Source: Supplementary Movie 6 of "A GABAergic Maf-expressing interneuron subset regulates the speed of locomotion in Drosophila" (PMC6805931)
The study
The authors use genetic intersections to activate chosen groups of TJ-expressing neurons with TrpA1, a heat-activated cation channel, and watch how freely moving larvae crawl and hold their bodies.

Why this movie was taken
It tests the motoneurons in the TJ group. The opening card reads CQ2-lexA, lexAop>>dTrpA1; TJ-Flp, 12h old L1 (first-instar larva), 23°C. TrpA1 is made only where CQ2-LexA and TJ-Flp overlap, expected to be four of the six TJ motoneurons per hemisegment. In the paper's assay larvae on an agar plate are viewed at 23°C (channel inactive), then about 31°C (channel active); a later 31°C part is likely but not confirmed from the frames seen. The control, without TJ-Flp, is Supplementary Movie 5. Greyscale single view of a larva, no fluorescent marker; the first frame is a text card. No clock or scale bar is seen; frame interval and scale are not stated.

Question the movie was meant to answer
Does activating these motoneurons change the larva's crawling or body posture, and if so, how?

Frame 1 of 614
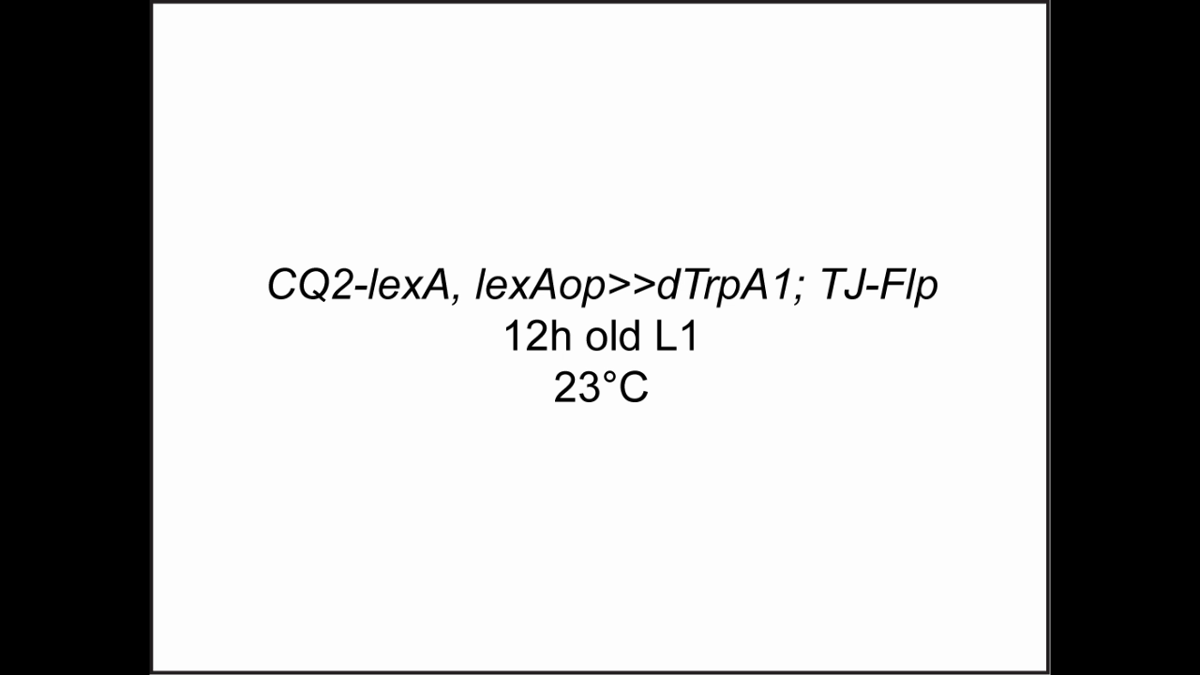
The system is the motor circuit of a newly hatched fruit fly larva, whose nerve cord drives a segmented body wall. In each half-segment about thirty motoneurons each excite a small set of muscles through glutamatergic junctions. From other work, forward crawling is a wave of contraction travelling from tail to head: premotor interneurons recruit each segment's motoneurons in turn and then silence them, so that muscles shorten and relax against the fluid-filled body cavity.

This experiment places a heat switch in a few of those motoneurons. CQ2-LexA drives the transgene, and the TJ-Flp recombinase should let TrpA1 be made only where both are active, expected to be four of the six TJ motoneurons per half-segment. CQ2 is known to target the U motoneurons, which mostly serve dorsal and dorsolateral muscles. Warming should open TrpA1, let cations in and depolarise these cells in all segments together, overriding their timing. Lasting dorsal contraction could then probably bend the body or block the wave.

The opening card gives a 12-hour first-instar larva at 23°C, where TrpA1 should be closed and the circuit should run on its own rhythm. No animal is visible yet, so crawling and posture cannot be judged; what follows should provide the unactivated baseline.

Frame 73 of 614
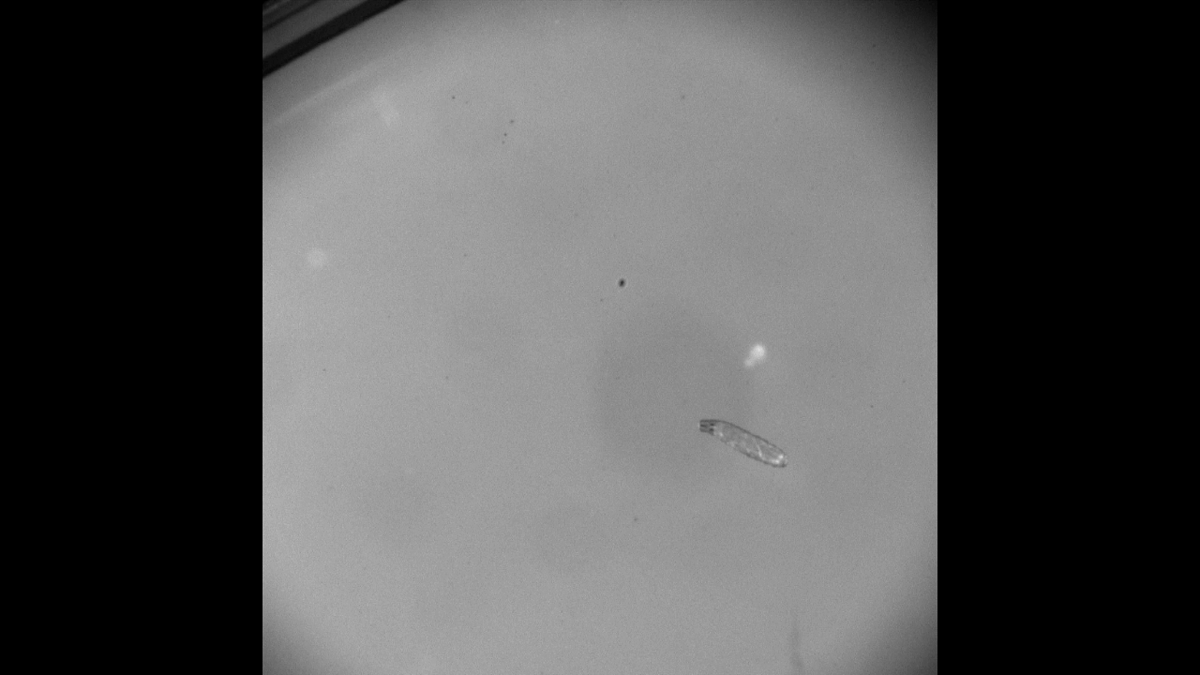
At 23°C the larva holds an extended posture, as expected if TrpA1 is closed and the CQ2/TJ motoneurons fire only when the crawling circuit recruits them. Its body is long and slender, with no strong shortening or curling, so there is no sign of sustained contraction across all segments. Internal fluid pressure, balanced by modest muscle tone, probably keeps the soft body wall extended.

The dark paired structures at one end are probably the mouth hooks and head skeleton, which would make that end the head. The bright lines along the trunk are probably air-filled tracheae. The head end is angled slightly from the trunk, perhaps because muscles on one side of the anterior segments are shorter, as in steering or an exploratory head sweep.

This is the first view of the animal, so a single posture cannot show whether a peristaltic wave is travelling or how fast the larva crawls. From above, slight dorsal or ventral bending could also be missed.

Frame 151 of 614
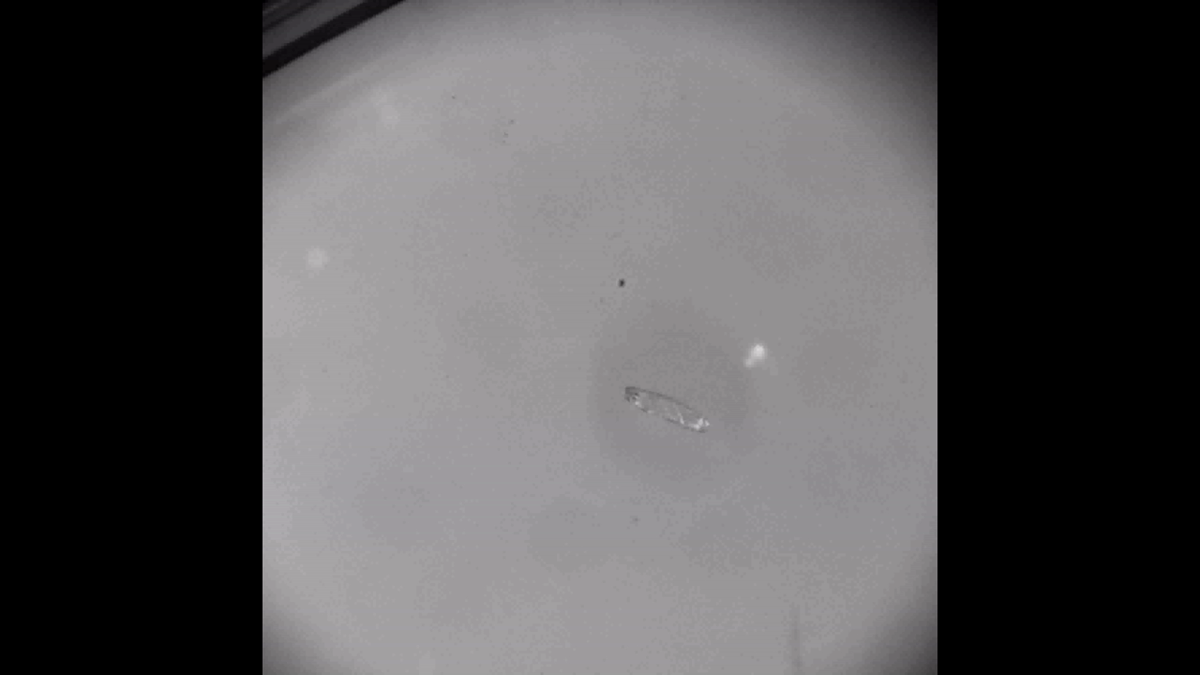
The larva is crawling forward in regular strides, so its nerve cord is producing a working locomotor rhythm at 23°C. It travels about 0.8 of a body length, and the end carrying the dark mouthparts leads throughout, which supports the earlier identification of the head. Head and tail move in steps with near-standstills between them: three full strides, centred near frames 95, 115 and 135, follow the end of an earlier one. Each carries the larva a little over a fifth of a body length. The trunk stays extended, and its length changes by only a few per cent.

Each step is probably one tail-to-head contraction wave, with the CQ2/TJ motoneurons firing briefly in their turn. The wave itself cannot be seen passing from segment to segment at this size.

The head straightens, angles again and then realigns while the trunk keeps its heading, which fits small steering movements by anterior segments rather than a fixed bend. Any TrpA1 leak at this temperature is therefore too weak to stop crawling or curl the body, giving a usable baseline for activation.

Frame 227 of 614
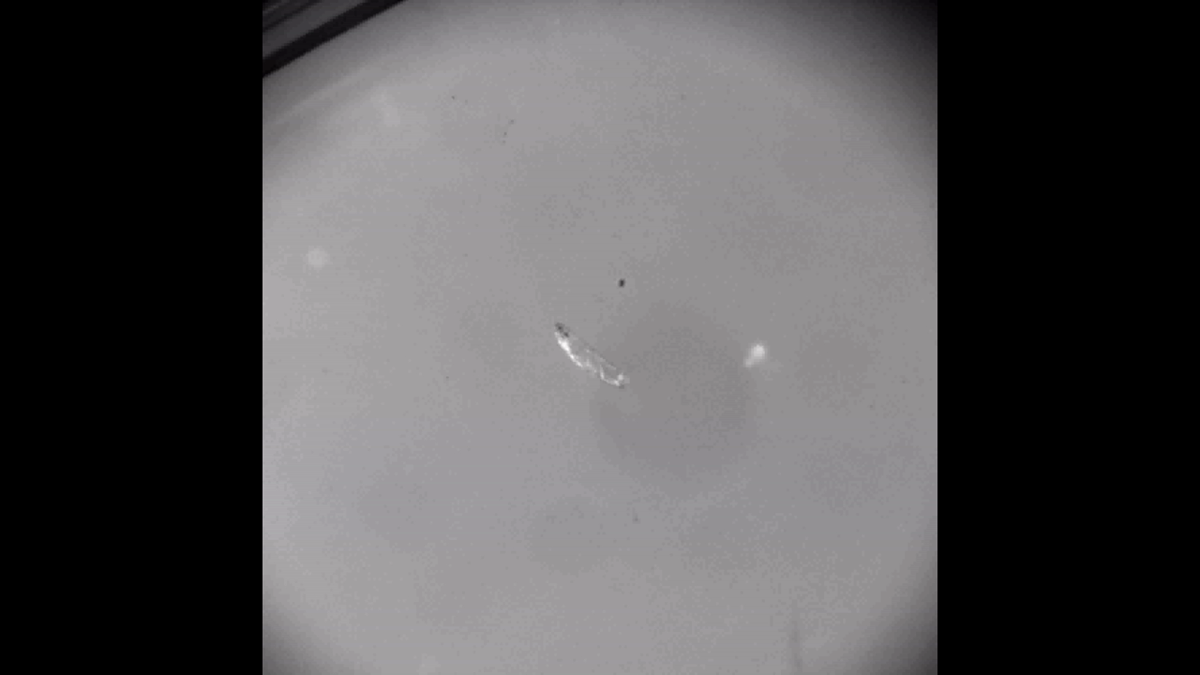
The larva keeps crawling forward and now steers, so at 23°C its circuit can combine propulsion with one-sided bending. It covers about one body length, slightly more than over the previous, similar interval, and head and tail advance by similar amounts. Body length at the sampled moments hardly varies, which argues against a build-up of tonic contraction.

The head repeatedly angles toward the same side, partly straightening in between, and the trunk gradually swings the same way, ending in a gentle curve. In other work, larvae turn when anterior segments contract more strongly on one side, and the rest of the body then follows as waves continue. That probably explains this turn. TrpA1 leak is a less likely cause, because the targeted motoneurons should lie on both sides and the bend waxes and wanes.

This adds flexible turning to the baseline; dorsal or ventral curvature remains hard to judge from this view.

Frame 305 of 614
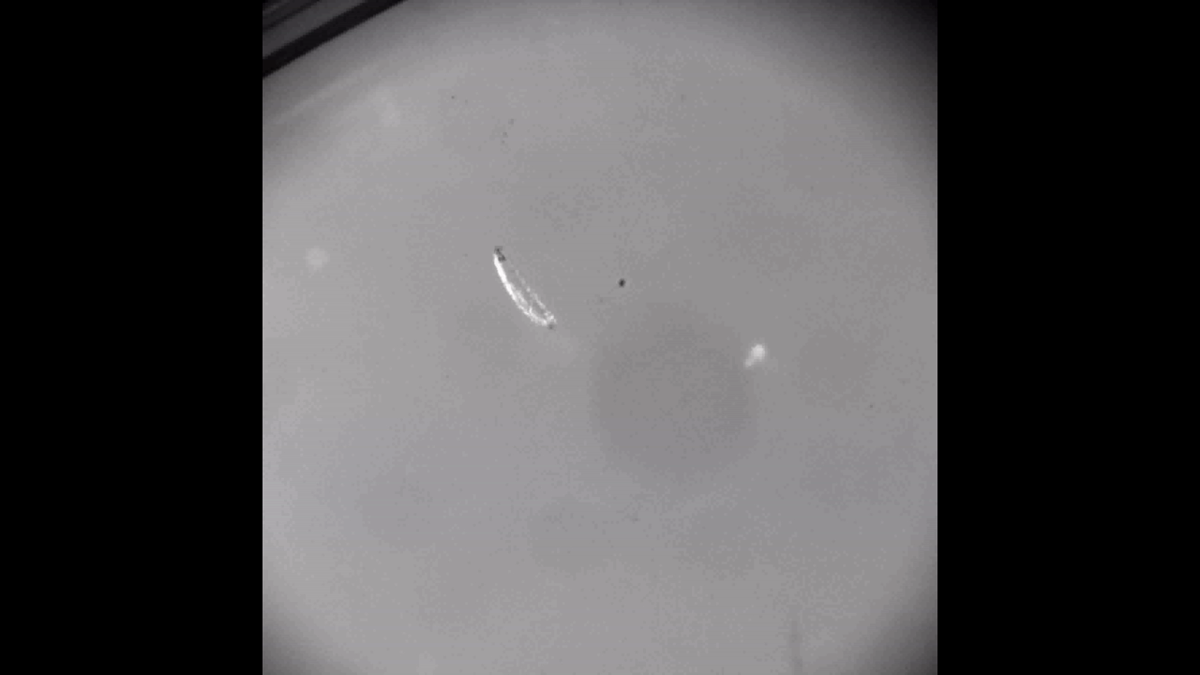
The larva keeps crawling while steering in discrete bouts, so its circuit still alternates between straight propulsion and one-sided bending. It covers roughly one more body length, similar to the last interval. Head and tail go on advancing in steps about 20 frames apart and nearly stop between them, so the steering has not disturbed the stride rhythm. Its length again varies little.

The earlier curve relaxes first, and the larva runs nearly straight with the head tipping slightly to the opposite side. The head and front trunk then bend clearly back toward the side of the previous turn; by the end this has opened into a shallow curve along the trunk, and the body axis has rotated modestly that way. Anterior muscles on the inner side probably shorten first, and continuing contraction waves carry the rear onto the new heading.

This reversibility strengthens the earlier reading as steering: steadily open TrpA1 channels would more likely cause lasting contraction or slowing. No warming is indicated yet, so this still reads as baseline.

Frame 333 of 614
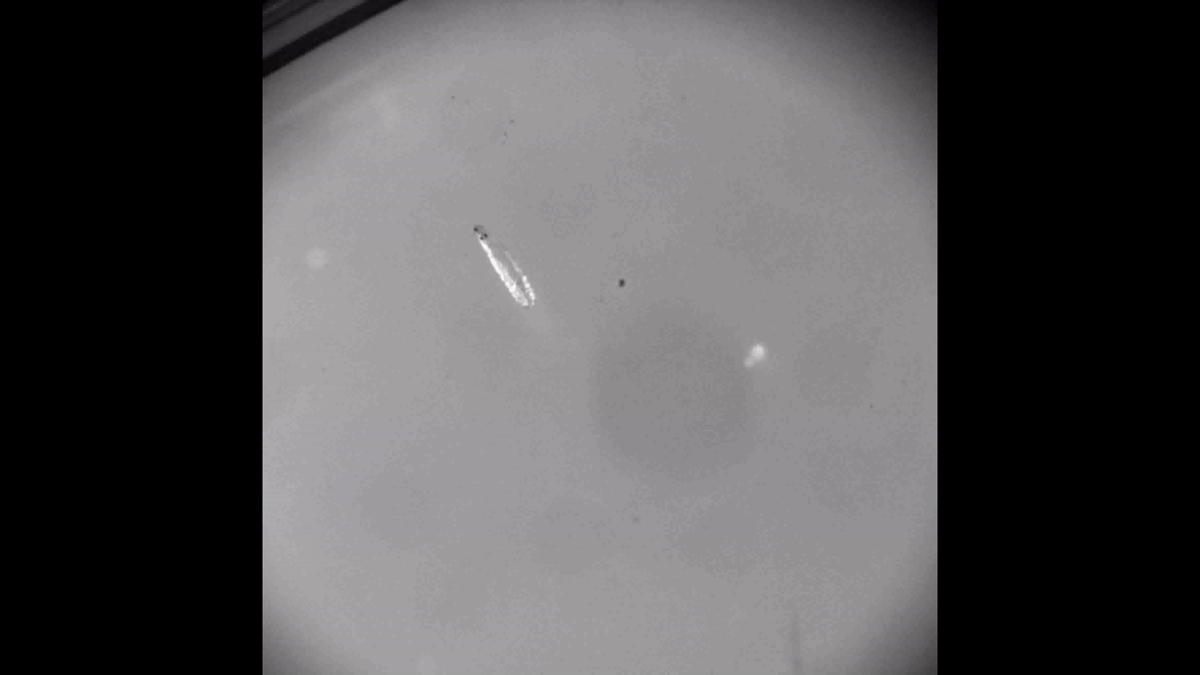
The larva relaxes its steering bend while still crawling forward, so the shortened muscles along its inner side lengthen again without interrupting propulsion. The shallow trunk curve opens progressively until the body is almost straight. By the end the head tips slightly to the opposite side, which probably reflects anterior drive shifting to the other half of the body.

Head and tail each advance by roughly a third of a body length, close to the earlier pace for an interval this short. The end of one stride is followed by a short near-standstill and then one clear new stride centred near frame 325, about 20 frames after the last, so the rhythm is unchanged. Overall length stays nearly constant.

The last bend produced little further reorientation. The overall body axis barely rotates as the curve opens, so the trunk did not fully take up the head's earlier direction, and the bend was probably a small course adjustment or an uncompleted turn. This return to straight crawling argues against sustained motoneuron activation, and there is still no sign of the heated phase.

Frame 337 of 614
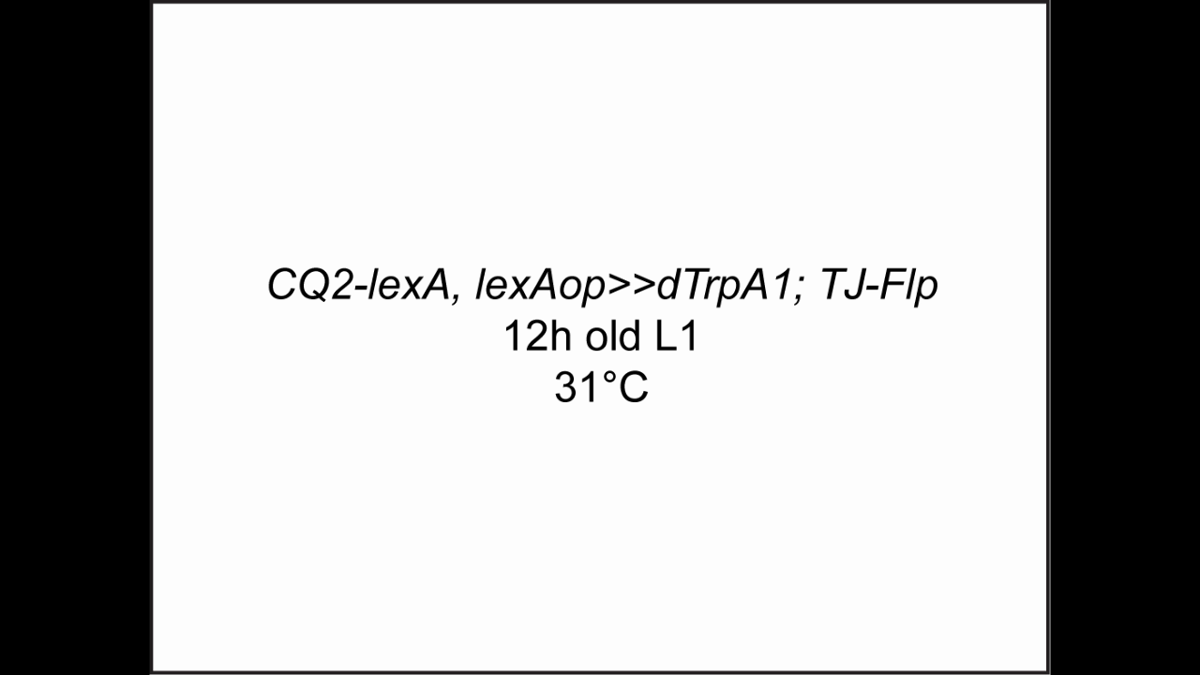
The targeted motoneurons now enter the test condition: the card keeps the same genotype and age but gives 31°C, confirming the heated phase and closing the 23°C baseline. In other work, Drosophila TrpA1 opens above roughly 25–27°C, so at 31°C cations should flow into the CQ2/TJ motoneurons and hold them depolarised. They would then probably release glutamate onto their muscles outside their turn in the crawling wave, while the rest of the circuit tries to keep its rhythm.

No larva is visible, so no response can be reported yet. The recording is cut here, which means the onset during warming is not shown, and the next animal may not be the same individual. Sustained shortening, dorsal curling or stalled travel would fit tonic muscle drive. Faster crawling alone could simply reflect warmth, which the control without TJ-Flp must separate from motoneuron activation.

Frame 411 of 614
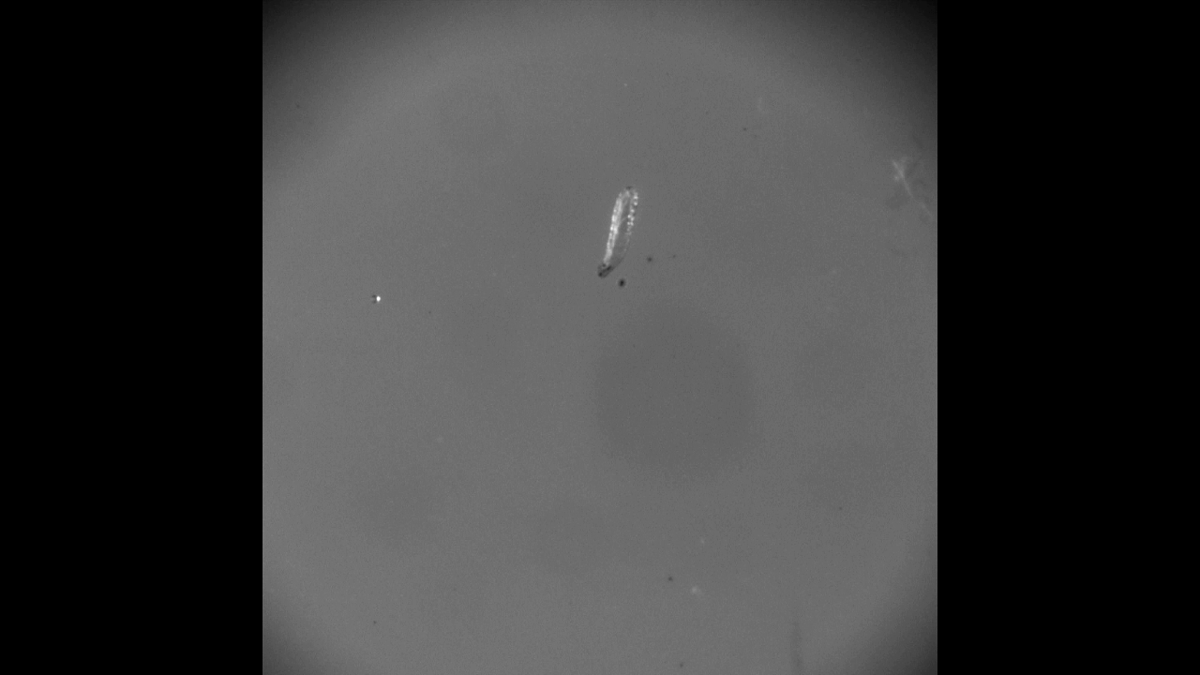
At 31°C, where TrpA1 should be open and driving the CQ2/TJ motoneurons, the larva's body is not locked in a tight curl. The trunk lies nearly straight, and the dark end, probably the head with its mouthparts, is angled to one side. If the channel is active as designed, any extra muscle drive is therefore not folding the animal in the plane of view at this moment. The slight head bend could be ordinary steering, as at 23°C, so it cannot be assigned to activation.

The body is about as long as at 23°C and at most slightly wider, between three and four times as long as wide. Tonic contraction of many segments should shorten a fluid-filled body and widen it, and there is no clear sign of that here; the small difference could be one phase of a stride or a different individual. The bright lines along both flanks, probably tracheae, do not settle whether the trunk arches dorsally.

This is the first view after the cut, so travel cannot yet be judged. Whether this posture persists and the animal advances will separate tonic contraction from normal crawling.

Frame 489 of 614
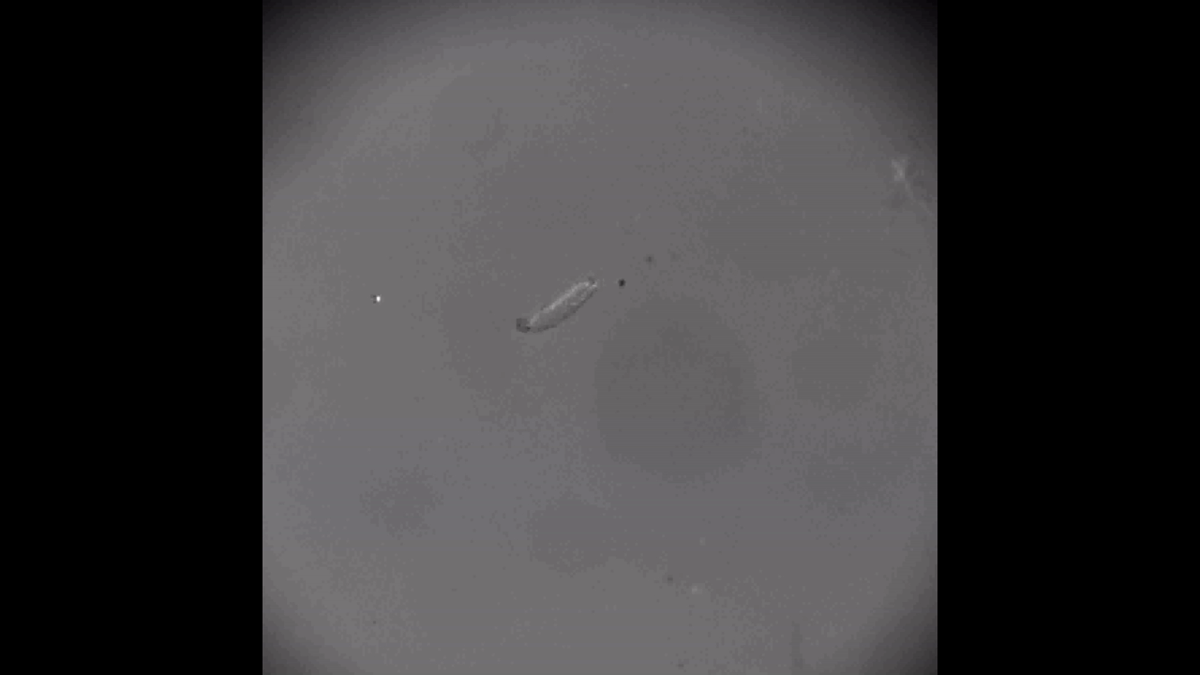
At 31°C the larva still crawls forward and turns, so driving the CQ2/TJ motoneurons, if TrpA1 is open as designed, has not stopped its wave generator or blocked one-sided steering. Head and tail each travel about one body length, close to the 23°C pace if playback is the same. The pace hides two opposite changes. The larva first stays in place for about ten frames, makes one stride, and then nearly stops again. After that its strides follow each other every 12–14 frames, faster than the roughly 20 frames at 23°C. Quicker strides are expected from warmth alone; in the control movie without TJ-Flp they quicken too.

During the second halt the head swings sharply to one side within a few frames; the front trunk then curves after it, the rear follows with the next strides, and the body axis swings by about 40 degrees. This is the usual larval order in other work: asymmetric anterior contraction turns the head, and peristaltic waves then bring the rear into line (PMC3156121). Body length fluctuates only slightly, with no progressive shortening, which argues against tonic contraction.

The undriven motoneurons, and inhibition between waves, probably keep segments relaxing in sequence. Modest dorsal arching remains hard to exclude from this view.

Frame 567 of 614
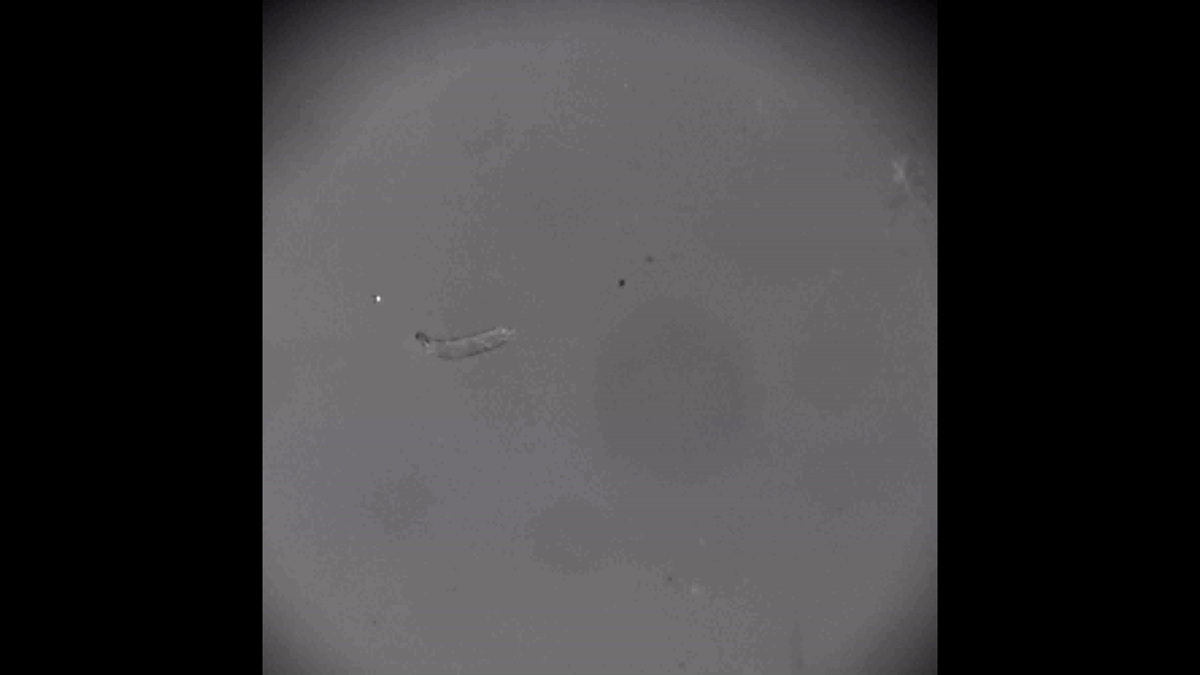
At 31°C the larva keeps crawling and steering, and its body still lengthens and shortens with its strides, so presumed drive from the CQ2/TJ motoneurons has not locked the body wall. Head and tail each advance about one body length, about the earlier pace. Four clear strides, centred near frames 501, 513, 527 and 543, follow each other every 12–16 frames. Body length rises and falls by about a tenth along with them, as the head and tail alternately lead.

The earlier bend unwinds as the trunk takes up the new heading, rotating by about 20 degrees; on the way the head briefly tips to the opposite side and returns. After a small advance near frame 557 the whole larva nearly halts, and the head then swings sharply to the original side on narrowed, extended anterior segments. Inner-side anterior muscles are probably shortening while the wave rhythm pauses.

The repeated lengthening is further evidence against tonic shortening. Weak TrpA1 drive, or masking by the undriven motoneurons, could each explain the missing gross effect.

